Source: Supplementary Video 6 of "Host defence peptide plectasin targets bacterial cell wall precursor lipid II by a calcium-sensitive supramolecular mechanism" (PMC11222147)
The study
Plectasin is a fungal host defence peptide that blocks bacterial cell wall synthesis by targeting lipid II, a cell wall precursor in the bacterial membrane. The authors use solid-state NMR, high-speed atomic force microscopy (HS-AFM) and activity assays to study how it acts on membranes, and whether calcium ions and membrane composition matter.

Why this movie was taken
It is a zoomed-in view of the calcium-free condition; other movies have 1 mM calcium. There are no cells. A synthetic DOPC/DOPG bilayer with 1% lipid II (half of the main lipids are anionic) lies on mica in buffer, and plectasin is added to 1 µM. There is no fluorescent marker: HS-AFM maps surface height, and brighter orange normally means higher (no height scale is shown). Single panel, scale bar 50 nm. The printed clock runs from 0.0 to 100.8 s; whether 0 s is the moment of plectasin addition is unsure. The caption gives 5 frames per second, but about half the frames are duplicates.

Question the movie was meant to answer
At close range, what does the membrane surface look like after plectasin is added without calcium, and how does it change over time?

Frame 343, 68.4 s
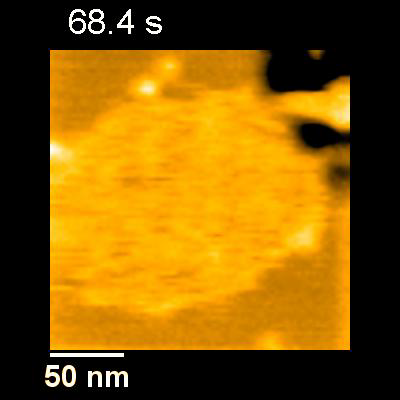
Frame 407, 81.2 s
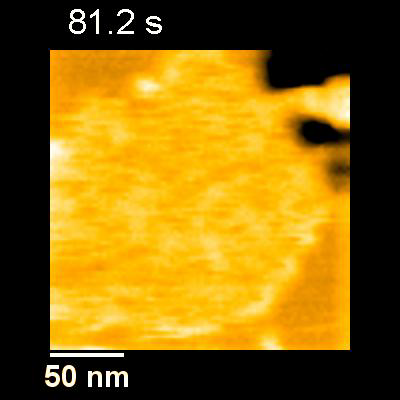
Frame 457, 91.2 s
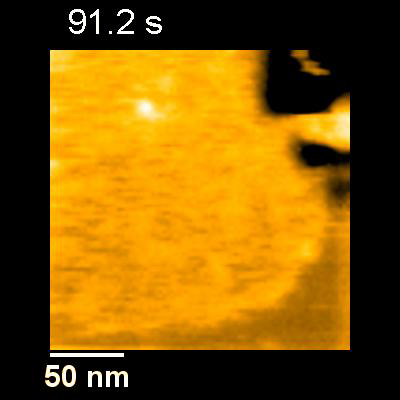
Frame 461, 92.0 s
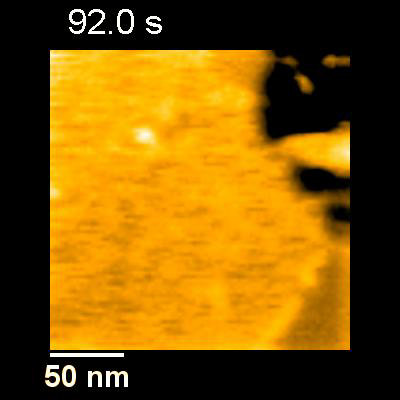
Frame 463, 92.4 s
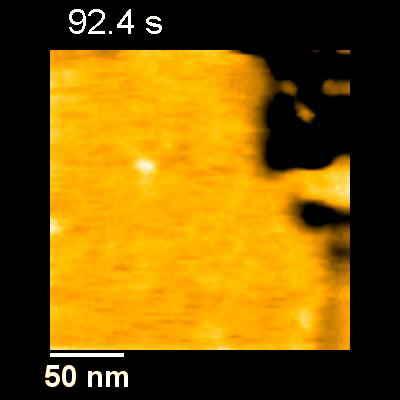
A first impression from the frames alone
Front seems pinned between two fixed particles, then breaks through within one scan. Seen: in the sampled scans from 72 to 86.4 s, most clearly at 77.6, 80.6 and 86.4 s, the front runs roughly as a chord from the far-side bright object to the bright upper particle. A bare corner lies behind it. The earlier notes record that corner being covered between 86.6 and 86.8 s and staying covered. At 100.8 s the opposite margin also lies close to the lower far-side particle and the stable pair. Known: moving fronts held by obstacles advance in sudden jumps when they depin. Inference: fixed clusters may set the pauses and bursts of plectasin-lipid II growth. This explains the 86.8 s burst without a merging neighbour, although a merger stays possible.

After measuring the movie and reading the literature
Plectasin layer's edge stalls, then jumps forward
In one movie of a calcium-free model membrane, one stretch of a growing plectasin layer's edge stood nearly still for 33 seconds and then filled the bare corner beyond it within about half a second; only one of four particles checked clearly coincided with a quiet spot on the edge, so it is not known whether particles cause the stall.

The test that the idea most needs, whether the edge rests at particles more often than at random places, could not be run: too few particles meet the edge, and no other movie was usable. The cause therefore stays open.

Plectasin binds lipid II and, without calcium, spreads over the bilayer as a loose, flickering layer. The first reader saw its upper edge rest on a line between two bright particles and then sweep over the bare corner in about one scan. That is correct. The edge there was nearly motionless from about 53 to 86 s, longer than reported, while the opposite margin moved outward. The corner was half-raised at 86.6 s, mostly covered at 86.8 s and fully at patch level by 87.0 s, and it stayed covered. This is one event in one movie.

Do the particles hold the edge? One of four particles checked gives a clear sign. At a particle on the lower edge, the position varied by only 1-3 pixels in all seven windows sampled before 68 s, against mostly 8-23 pixels further left. Near 68 s the edge moved about 33 nm on and left the particle inside the patch. Even here, a bright particle partly fixes the detected edge, and particle-free stretches on its right were also fairly quiet. After the jump the quietest column still lay at that position, with no particle at the edge.

The other three do not make the case. At the two upper particles the edge was not steadier than midway between them, although a second measure was slightly narrower near them. At the right-hand particle there was no clear quieting. The upper edge also sagged back by about 8 pixels between the particles in 96% of 91 frames; a front pushed against obstacles should bulge outward.

The burst has three live explanations. A neighbouring patch may have joined from outside the narrow view: Video 4, same condition, shows patches merging, and at 92.4 s the newly exposed area was already covered. But no incoming edge was seen, and the last pale remnant lay at the outer corner. Release from the particles is possible. Ordinary fluctuation is too, since the lower-right margin changes by similar areas between frames.

The source paper's Fig. 4, Fig. 5, Extended Data Fig. 7, captions and searched text report dynamic assembly and growth from edges, not stalls or particles. Domains held in place by substrate shape are known; a stalling, jumping plectasin edge is at most a new example of that family. A wider view with many particles would decide.

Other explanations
1. Merger with a patch outside the 208 nm field (45% for the burst). For: a corner static for 33 s filled in at most 0.4 s; at 92.4 s one shifted frame shows patch up to about 54 nm above the particle; separate patches join in Video 4. Against: no incoming edge is seen, and the last residue is at the outer top-left.

2. Release from the two upper particles (30%). For: the edge abuts both and is nearly static. Against: no SD minimum at them and inward sag instead of outward bowing, which disfavours simple obstacles. Attractive anchors remain possible.

3. Ordinary fluctuation or condensation (25%). For: corner level rises in frames 432-434 before the step; the largest lower-right single-frame change (about 1,200 nm2, including threshold noise) exceeds the burst (about 1,080 nm2, from a check fractions). Against: no return, and nothing like it in that corner in the prior 90 frames.

4. A quieter edge for reasons other than particles, such as nearness to the hole. For: particle-free columns at x180-210 are also quiet. Not excluded.

5. Display, levelling or tip. Display rejected for the final state; the small early rise may be levelling; tip influence is not excluded.

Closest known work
Nearest on the same molecule: PMC11222147 (opened), same data; dynamic growth, no particle-linked pauses. PMC13139365 (opened by keyword), the plectasin derivative NZ2114 by HS-AFM: dynamic smaller oligomers without calcium; no pinning passage found. Its supplementary comparison with plectasin was not opened.
Nearest on growth: PMC10366546 (opened by keyword), ostreolysin A6 crystals growing with strong association-dissociation near the membrane edge; no particle pinning in passages read.
Nearest on pinning: PMC7474073 (opened by keyword), lipid domains held at positions set by scaffold curvature; a different system, at equilibrium.
Left as new: only the description of a stall and jump of a plectasin edge, with one quiet node at a particle.

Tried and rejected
- First upper-front profiler was corrupted by interior noise.
- Corner series showed a false relapse from brightness tilt.
- Closed mask scores frame 434 as covered; raw levels show half-way.
- A check columns x220-240 in frames 31-180 sit at the search start (y135), so their zero spread is meaningless and unused.
- In frames 401-433 the lowest lower-front IQR is also at x160 (6 px) although no particle lies at the edge there: against a particle-only cause.
- Outward bowing between obstacles: came out against.
- Video 4 tracking failed; random-position test not possible.
- Searches found no title or abstract on particle pinning of lipid II-antibiotic layers.

